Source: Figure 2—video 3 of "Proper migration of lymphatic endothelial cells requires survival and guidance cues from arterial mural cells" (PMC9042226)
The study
The authors use live imaging and cell ablation in zebrafish embryos to ask whether mural cells (MCs) on the arterial intersegmental vessels (aISVs) of the trunk influence lymphatic endothelial cells (LECs) as they leave the horizontal myoseptum.

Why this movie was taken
Embryos were mounted on their side in agarose and targeted at about 57 hours post fertilization with a 790 nm two-photon laser, aimed either at an MC ahead of a migrating LEC or, as a control, at tissue next to an MC. Transmitted light was recorded to check the vessel and its blood flow. The caption calls this file MC ablation and video 4 the control; the frames alone do not confirm which it is. Green: pdgfrb-driven GFP, which marks MCs, though other tissue can also be green. Bright white-grey: lyve1b:DsRed, marking lymphatics and veins. Grey background: transmitted light. Single panel; the printed clock runs from 00:00:00 to 04:47:51 (read as h:min:s). No scale bar is visible.

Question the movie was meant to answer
After laser targeting, what happens over the next hours to the DsRed-labelled cells, the GFP-labelled cells, and the vessel and its blood flow?

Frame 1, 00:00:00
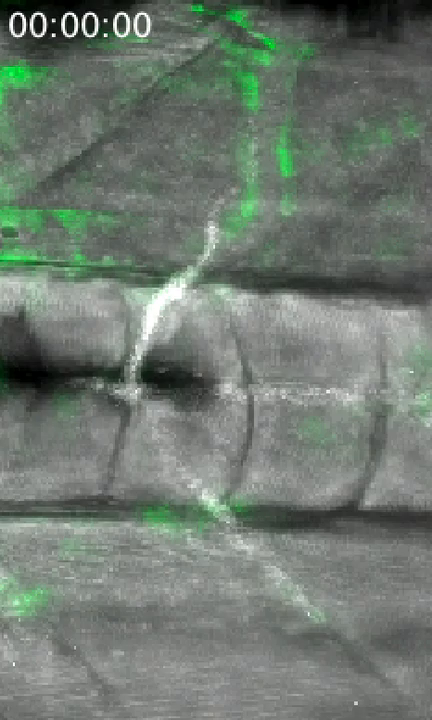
Lymphatic endothelial cells (LECs) in this zebrafish trunk are leaving the horizontal myoseptum, the sheet that divides dorsal from ventral muscle. In other zebrafish work, their precursors sprout from the posterior cardinal vein, gather here, then migrate along arterial vessels to build the dorsal and ventral trunk lymphatics (PMC11457512, PMC8205915). Mural cells (MCs) wrap and stabilize these arteries and may also supply guidance or growth cues. Targeting an MC ahead of an LEC tests whether the LEC needs it, provided the artery survives and keeps carrying blood.

At the clock's start, a lyve1b:DsRed-positive LEC stretches from the DsRed-positive line at the myoseptum, across the notochord, to a bright blunt end beside the lowest pdgfrb:GFP-positive cell. A much fainter, thinner process already runs past that cell toward the upper one, so the LEC is touching or close to MCs from the outset. The two upright GFP-positive strands probably mark MCs on opposite sides of one vessel, whose lumen shows grainy dashes like blood cells caught by the scan. GFP beside the notochord may mark other tissue, such as floor plate. A second DsRed-positive strand runs ventrally from the myoseptum, as a ventrally migrating LEC would.

No lesion is evident and the target is unmarked. A fluorescence-only movie from this paper that matches this embryo is labelled control ablation, so this is probably the control.

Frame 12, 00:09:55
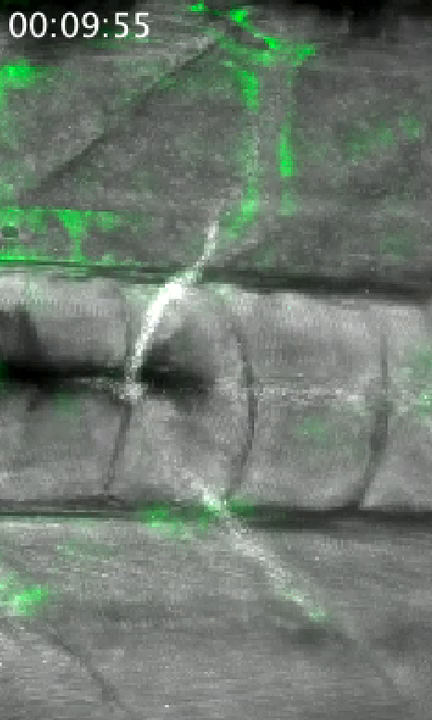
The LEC keeps its dorsal extension over these ten minutes without clear progress. Its rear is still anchored at the myoseptum and its bright blunt end still lies beside the lowest GFP-positive mural cell (MC), while the faint process ahead continues past that cell along the near side of the vessel. The brightest part of the cell sits slightly closer to the dorsal edge of the notochord, but the shift is small enough to be focus or tissue position. Slow advance would be unsurprising, because endothelial migration usually becomes obvious over tens of minutes to hours.

The GFP-positive MCs on both sides of the vessel persist, including those nearest the LEC, so no MC has visibly been lost. Grainy, scan-to-scan changes in the lumen between them resemble those over the axial vessels below the notochord, so blood is probably passing. This interval serves as a baseline.

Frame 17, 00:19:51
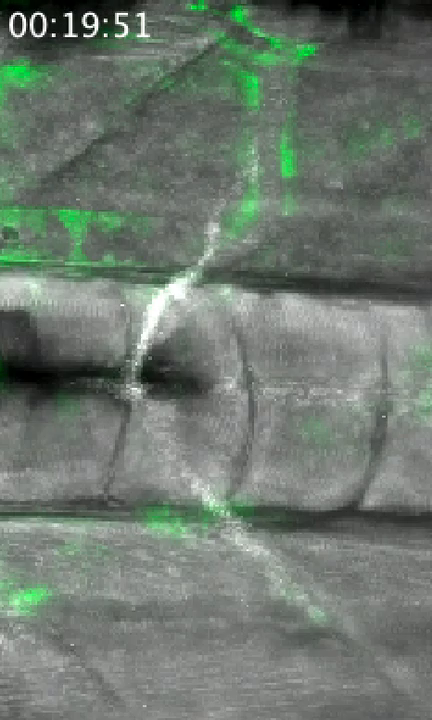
The LEC has still not advanced. Its rear remains at the myoseptum, its brightest part stays near the dorsal edge of the notochord, and its blunt end stays beside the lowest GFP-positive mural cell (MC). The earlier hint of the cell body moving forward gains no support.

The faint DsRed beyond the blunt end is probably the LEC's own thin leading process: it joins the bright cell and follows the near side of the vessel. Its part just above the lowest MC brightens, while its farthest stretch toward the upper MC is slightly weaker, as if cytoplasm were gathering behind the front. A weakly labelled vein is less likely, because the vessel lumen lies on the other side of this line, between the two GFP-positive strands.

The MCs persist on both sides, with no visible loss or fragmentation. The lumen keeps its changing grainy texture, which fits continuing blood flow.

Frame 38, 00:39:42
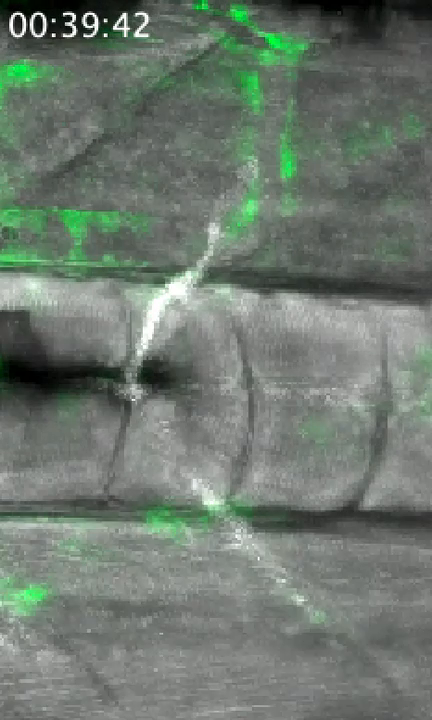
The LEC is drawing its leading front back while the front broadens. The thin line that reached toward the upper GFP-positive mural cell (MC) has faded, and the DsRed ahead of the bright blunt end is now a broader, speckled patch just above the lowest MC, with a weak trail back to the cell. A tip that shortens and spreads like this is probably pausing and probing before its next extension. The fluorescence-only movie of this embryo shows the same blunt, shortened front at this time, so focus alone does not explain it. The cell body and its rear at the myoseptum stay put.

The ventral DsRed-positive strand looks more broken within the notochord, but in that companion movie its tail to the myoseptum stays whole, so this is probably focus.

MCs remain on both sides of the vessel, and the lumen between them keeps its changing texture, which fits continuing blood flow.

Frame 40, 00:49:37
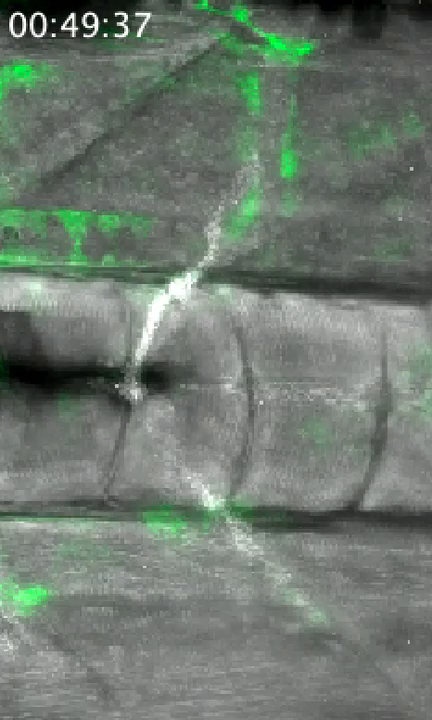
The LEC holds its short, broad front above the lowest GFP-positive mural cell (MC), and the link from the bright cell to that front is now easier to see. A thin, speckled process runs from the dorsal edge of the notochord past the MC and along the near side of the vessel, as expected if the cell uses the MC-bearing vessel as a track. The link has brightened slightly, perhaps as cytoplasm enters it. It is not a new junction, because the fluorescence-only movie of this embryo shows the process continuous before and after. The bright cell body and its rear at the myoseptum have not moved, so the cell is reaching rather than translocating.

The ventral DsRed-positive strand is again faintly traceable from the myoseptum past the notochord's ventral edge, so its earlier breakup was fluctuation or focus.

MCs remain beside the protrusion, the lowest slightly softer in outline but not fragmented. The lumen's changing texture persists, which fits continuing blood flow.

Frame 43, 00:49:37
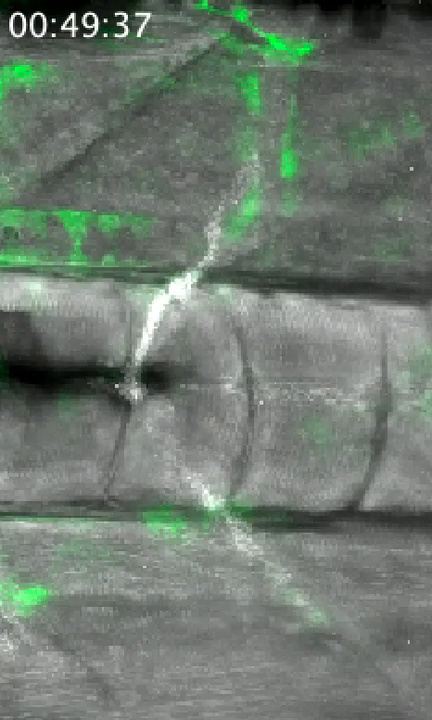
No biological time passes here: the clock stays at 00:49:37 and the same image is held, so the unchanged cells say nothing about whether the LEC has paused or the mural cells are stable. For the same reason, the lack of movement in the vessels cannot be taken as stopped blood flow.

The held view does show how the cells are arranged. The LEC's thin process leaves the bright cell body at the notochord's dorsal edge and passes along the near side of the lowest GFP-positive cell. It reaches just dorsal to that cell, where it meets the strand. The LEC is therefore probably already in contact with, or very close to, a mural cell, although a single projected view cannot prove they touch. GFP-positive cells are still present beside the process and further dorsally, so mural cell loss remains undemonstrated.

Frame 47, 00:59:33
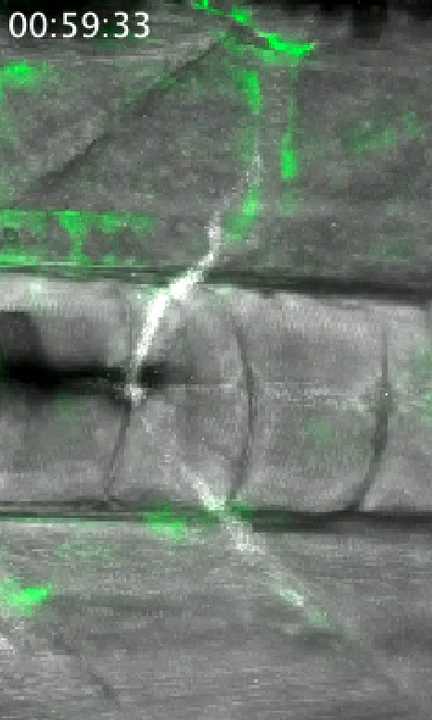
The LEC keeps its reach along the near side of the vessel, but the front has slimmed over these ten minutes. The broad, speckled DsRed above the lowest GFP-positive mural cell (MC) has narrowed to a thin line, as when a spread front reorganizes into a slender process. The fluorescence-only movie of this embryo shows the front slightly more dorsal than at 00:39:42, so the narrowing is not a retreat. The brighter blunt end below the MC is sharper but no further dorsal, and the cell body and its rear at the myoseptum have not moved.

The ventral DsRed-positive strand looks brighter and more continuous, especially beyond the notochord's ventral edge. The strand has fluctuated before, so this is not clear growth.

GFP-positive MCs persist on both sides of the vessel, the lowest one still beside the process. After about an hour there is no visible MC loss, and the lumen keeps the changing texture expected of flowing blood.

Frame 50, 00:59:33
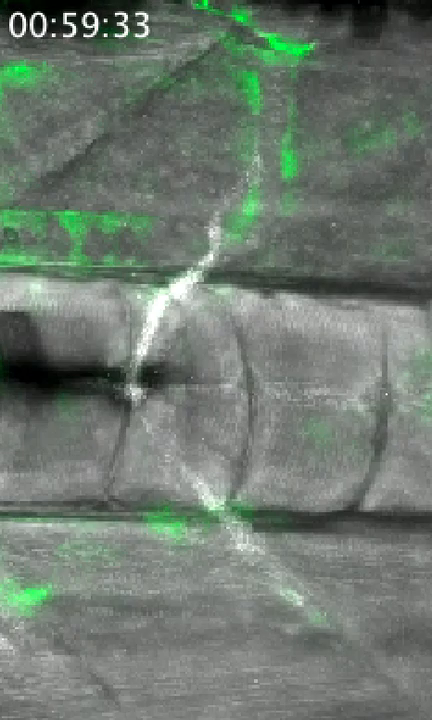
The system gets no further biological time here: the clock holds at 00:59:33 and the same image persists, so the unchanged LEC and mural cells (MCs) tell us nothing about pausing, stability or blood flow.

The held view does refine how the LEC meets the vessel. Its brighter blunt end sits a short distance from the lowest GFP-positive MC, and from there only a faint, broken DsRed trail slants dorsally past that cell and reaches the vessel's near side just above it. The cell probably has most of its cytoplasm behind the blunt end and only a thin process ahead. The lower part of this trail is slightly separated from the MC, so close contact is likelier above the MC than along it. The lowest MC is still present, so MC loss is not shown.

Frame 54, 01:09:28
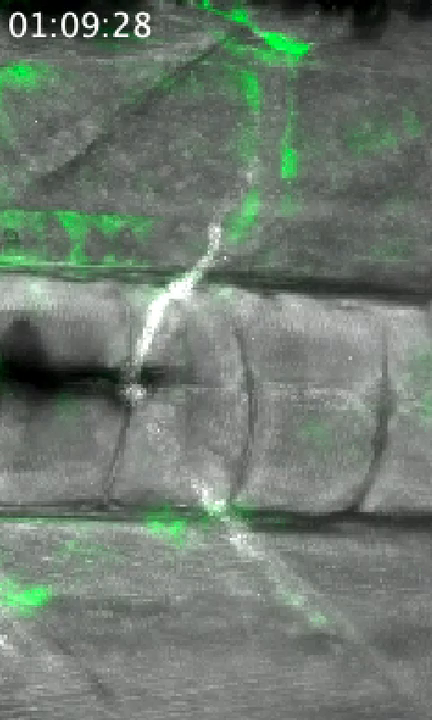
The LEC is probably starting to climb again, with a front too thin to see clearly here. The faint DsRed past the lowest GFP-positive mural cell (MC) looks weak, but it is no dimmer above that cell than ten minutes ago, and a slight trace now reaches higher on the near side of the vessel. In the fluorescence-only movie of this embryo the front advances as a fine spike over these ten minutes. A thin spike going ahead of the cytoplasm is what a migrating endothelial tip would send. The bright blunt end, the cell body and the rear at the myoseptum stay in place, so the cell is extending, not translocating.

The ventral DsRed-positive strand again looks broken between the myoseptum and the notochord's ventral edge. It has faded and recovered before, so this is not evidence of a severed cell.

MCs on both sides of the vessel persist without fragmenting, and the far one now sends a thin process dorsally. The lumen's texture still changes from scan to scan, as flowing blood would cause.

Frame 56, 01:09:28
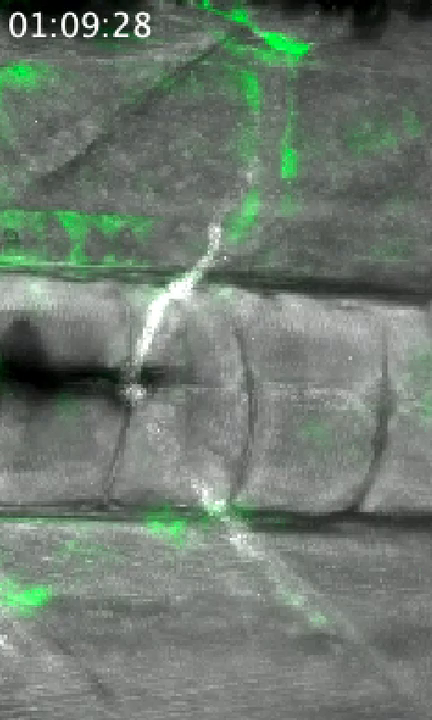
The clock holds at 01:09:28 with the same image, so no biological time passes. The unchanged LEC and mural cells (MCs) say nothing new about movement, survival or blood flow.

The held view does show how little of the LEC's front is visible. The bright blunt end lies just short of the lowest GFP-positive MC, and faint DsRed sits on the vessel's near side in the weakly GFP-positive stretch between that cell and the next one dorsally. With little visible DsRed joining the two, this is probably the far part of an LEC process whose link is too thin to follow, so the faint link does not mean the LEC has withdrawn. The weak GFP there need not mean a lost MC either, because MCs can cover vessels discontinuously and the lowest one is still intact beside the LEC.

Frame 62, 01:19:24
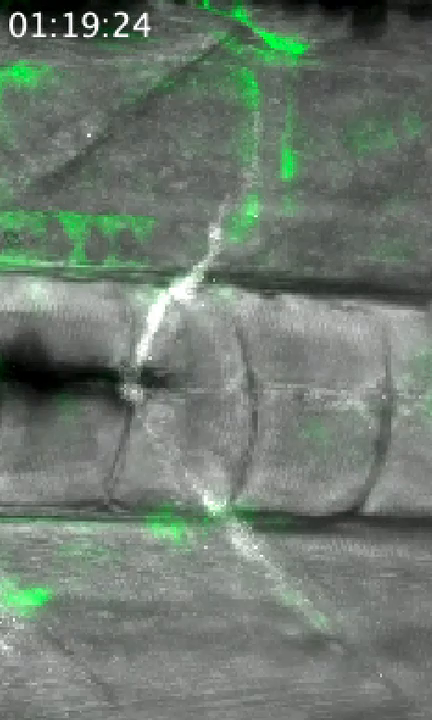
The LEC has extended its leading process dorsally. A thin DsRed-positive trail leaves the bright blunt end, slants past the lowest GFP-positive mural cell (MC), then follows the near side of the vessel to the lower end of the upper MC. DsRed in this upper stretch, almost absent ten minutes ago, is now clear, and the fluorescence-only movie of this embryo shows the same advance, so this is outgrowth rather than focus. The body and rear at the myoseptum have not moved, so the LEC is sending a slender process from one MC to the next while staying anchored. The ventral DsRed-positive strand looks more continuous, but without a comparable measurable gain.

The lowest MC looks patchier, with a brighter upper part and a weaker lower part, yet its total GFP has not fallen, so this is not damage. The lumen beside the process keeps its changing texture, which fits continuing blood flow.

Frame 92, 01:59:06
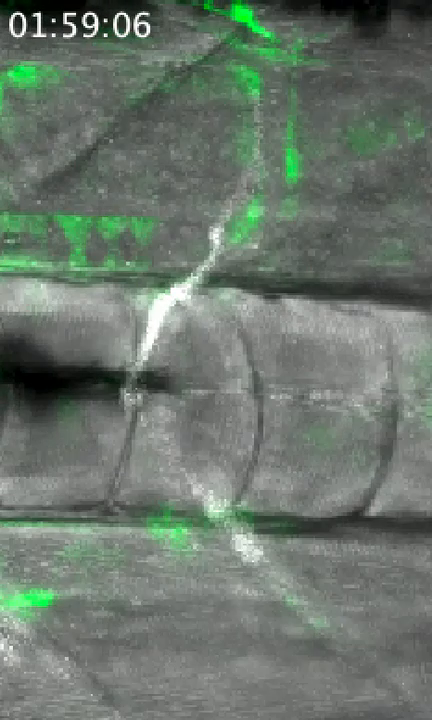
The LEC goes on extending slowly while its body stays over the dorsal half of the notochord. The DsRed-positive process ahead of its bright blunt end has brightened, and its faint front now runs alongside the upper GFP-positive mural cell (MC) rather than stopping below it. Slow lengthening with an anchored rear suits a cell reaching along a substrate.

Over the same 40 minutes, the lower edge of the upper MC's GFP has drawn back dorsally, leaving the MC shorter. It may be shifting or rounding as the LEC arrives, though coincidence is possible. The lowest MC again has a compact, slanted, continuous outline. The stretched MC on the far side of the vessel also persists, so there is no visible MC loss, and the lumen between them still shows changing texture, as expected with flow.

In the ventral DsRed-positive strand, signal is concentrating in a clump just beyond the notochord's ventral edge. A second LEC may be gathering its cell body there as it moves ventrally.

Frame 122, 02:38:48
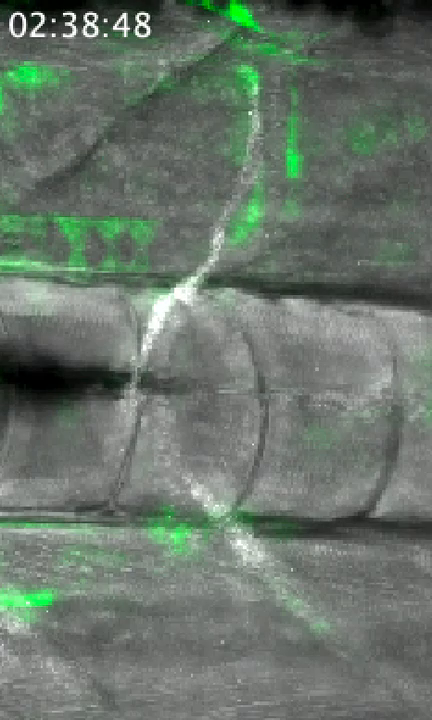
The LEC is now moving material into its dorsal process. Over these 40 minutes the DsRed line along the near side of the vessel roughly doubles in brightness in its upper stretch, becoming a nearly continuous process past the lowest GFP-positive mural cell (MC) and up alongside the uppermost one. The front has climbed to the upper part of that cell. The cell body over the notochord narrows and dims slightly, by about a tenth, so forward flow of cytoplasm is plausible, although new synthesis of DsRed could contribute. A pre-existing, weakly labelled vessel does not explain a line that has grown along the vessel in this way.

The rear stays attached at the myoseptum, so this is elongation, not yet whole-cell migration.

MCs remain on both sides of the vessel, including the lowest one beside the process, so the LEC is elongating alongside cells with no visible ablation. The lumen beside it still shows the scan-to-scan changes expected of flowing blood.

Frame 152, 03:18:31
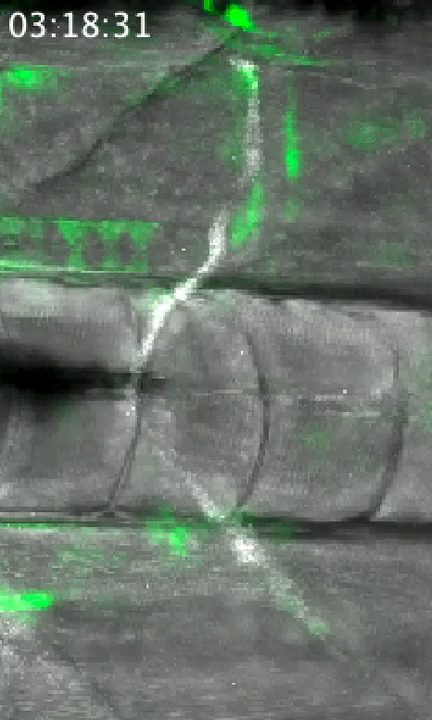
The LEC keeps shifting material dorsally, and its path now has two thick parts joined by a thin bridge. By 02:58:40, DsRed brightens at the dorsal end and bends beside the uppermost GFP-positive mural cell (MC), so the front has reached the top of the MC-covered stretch. The part between the notochord and the lowest MC also thickens by nearly half, while the cell body over the notochord slims, as expected if cytoplasm is flowing forward.

Between these parts, the link past the lowest MC thins until it appears as a gap at 03:18:31, leaving a blunt tip below it. In the fluorescence-only movie of this embryo the link is very thin at this moment but unbroken, so the gap is a bridge too faint to see over the transmitted light. A leading LEC and a follower in contact, or one cell drawn out between two masses of cytoplasm, would both look like this.

MCs persist on both sides of the vessel with no visible ablation, and the lumen's texture keeps changing, as with flow.

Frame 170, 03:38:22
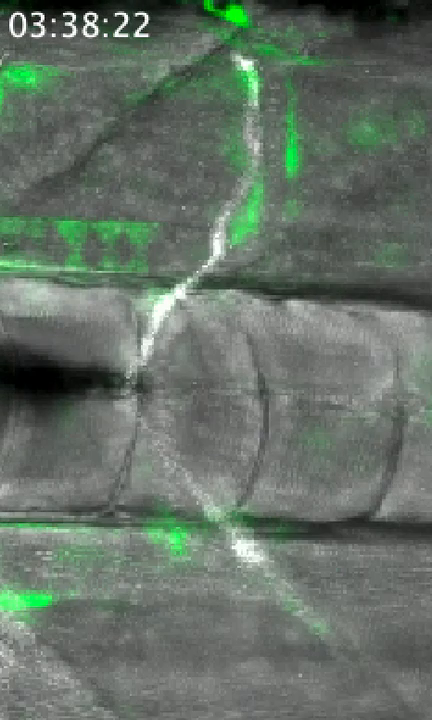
The LEC is refilling the thin bridge past the lowest GFP-positive mural cell (MC). The blunt tip still seems separated at 03:28:26, but by 03:38:22 a continuous process slants past that MC onto the vessel. The fluorescence-only movie of this embryo also shows the link thickening sharply at this moment after two thin timepoints, so the change is real and not just focus, although the bridge had never broken. Cytoplasm moving back into one cell's bridge, or a follower LEC extending along a leader's rear, would both look like this.

The ventral DsRed-positive strand looks finer and more continuous toward the myoseptum, a link that persists throughout in that companion movie, so this need not be new growth.

The LEC body over the notochord barely moves, so this is redistribution or reach, not whole-cell migration. The lowest MC keeps its shape beside the link and those further dorsally persist, so ablation is still not visible. The lumen's changing texture also persists, which fits flow.

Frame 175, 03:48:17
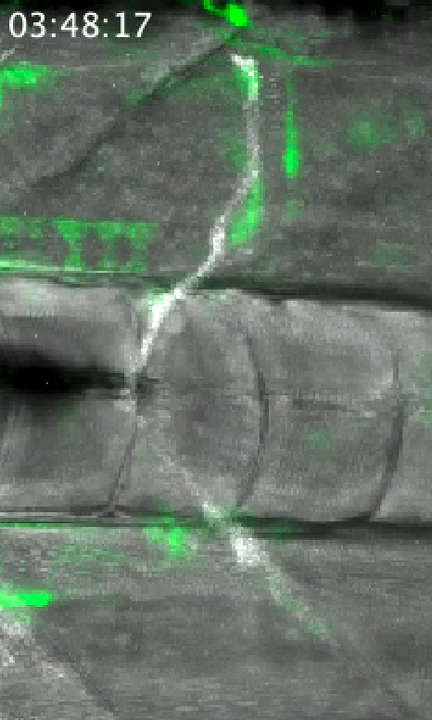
The LEC's bridge stays filled for another ten minutes while the stretch just above the lowest GFP-positive mural cell (MC) brightens by about half. Cytoplasm is probably passing through the bridge into the dorsal part of the path. The thin process still slants past the MC and runs unbroken up the near side of the vessel to the bent dorsal end. The fluorescence-only movie of this embryo also shows a thick bridge here, which supports real refilling.

The ventral DsRed-positive strand looks fainter across the notochord, but its signal there and in the clump beyond the ventral edge hardly changes, so this is minor fluctuation.

The LEC body over the notochord has not clearly advanced and its rear remains near the myoseptum, so the path is loading dorsally without whole-cell migration. One stretched cell or two cells end to end both remain possible.

MCs persist beside this path with no visible ablation, and the lumen between the GFP-positive strands still changes from scan to scan, as flowing blood would cause.

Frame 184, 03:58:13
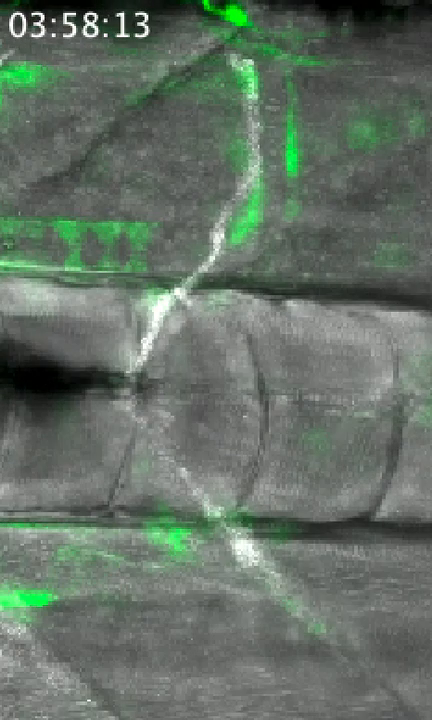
The LEC path holds for another ten minutes, now about twenty minutes with its bridge refilled. The DsRed-positive process still runs unbroken from the cell body over the notochord, past the lowest GFP-positive mural cell (MC) and up to the bent dorsal end, and the part above the MC remains bright. The bent end has not advanced and is slightly dimmer, and the body has not moved, so the system is redistributing material along an established path rather than climbing. A small side spur where the body meets the notochord's dorsal edge could be a short protrusion, but it is too small to be sure.

The ventral DsRed-positive strand is essentially unchanged, with its clump still compact just beyond the notochord's ventral edge, as if a second LEC body has settled there.

The MCs beside the path persist, so ablation is still not visible. The lumen beside them keeps its changing texture, which fits continuing blood flow.

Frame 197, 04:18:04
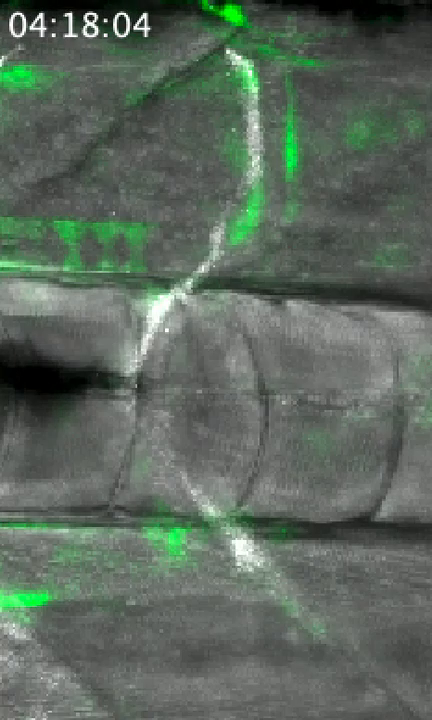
The LEC path is loading its dorsal part while the bridge past the lowest mural cell (MC) thins again. Over these 20 minutes the DsRed-positive stretch between the lowest and uppermost GFP-positive MCs becomes broader and much brighter, while the bent end beside the uppermost cell sharpens but hardly advances. The link beside the lowest MC loses over a third of its signal, repeating the thinning before 03:18:31, and the fluorescence-only movie of this embryo shows both changes. Cytoplasm moving dorsally out of a stretched region would fit, as would a leading LEC pulling ahead of a follower with which it keeps contact.

The LEC body and its rear near the myoseptum stay put. The ventral DsRed-positive strand looks fainter toward the myoseptum, but its tail stays whole in that companion movie, so it has not withdrawn.

The MCs beside the path keep their positions and elongated shapes, so no ablation is visible, and the lumen still shows the changing texture expected of flow.

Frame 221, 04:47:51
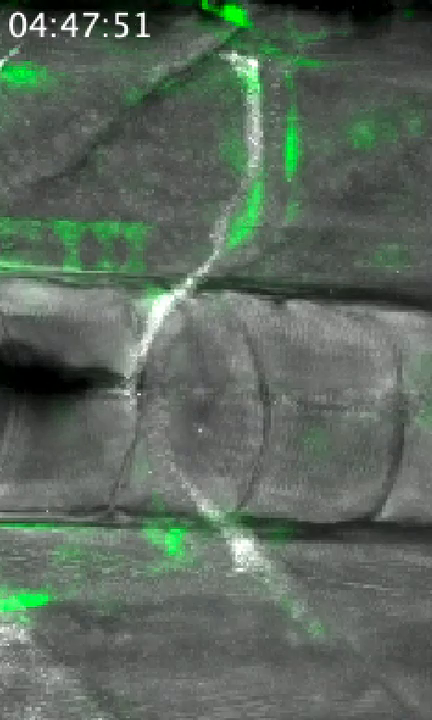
The LEC path ends the movie as a continuous track from near the myoseptum to the dorsal trunk, now spreading at its dorsal end. Over these 30 minutes the bent DsRed-positive end widens into a flattened cap above the uppermost GFP-positive mural cell (MC), as a leading LEC might do when it stops climbing and probes sideways. The fluorescence-only movie of this embryo shows the cap pointing both ways along the body. In other zebrafish work, dorsally migrating LECs form the dorsal longitudinal lymphatic vessel here (PMC8205915), but no long branch has formed yet. The link past the lowest MC looks beaded at 04:28:00, then more even by 04:47:51, so its thinning was again temporary. One stretched cell or several in file remain possible.

The LEC rear stays near the myoseptum, so the net result is dorsal elongation without clear rear release. The GFP-positive MCs beside this path persist, and the vessel lumen still shows changing texture, so the artery probably still carries blood. Extension past surviving MCs on a perfused vessel is the outcome expected of a control ablation, the label given to the matching fluorescence-only movie.

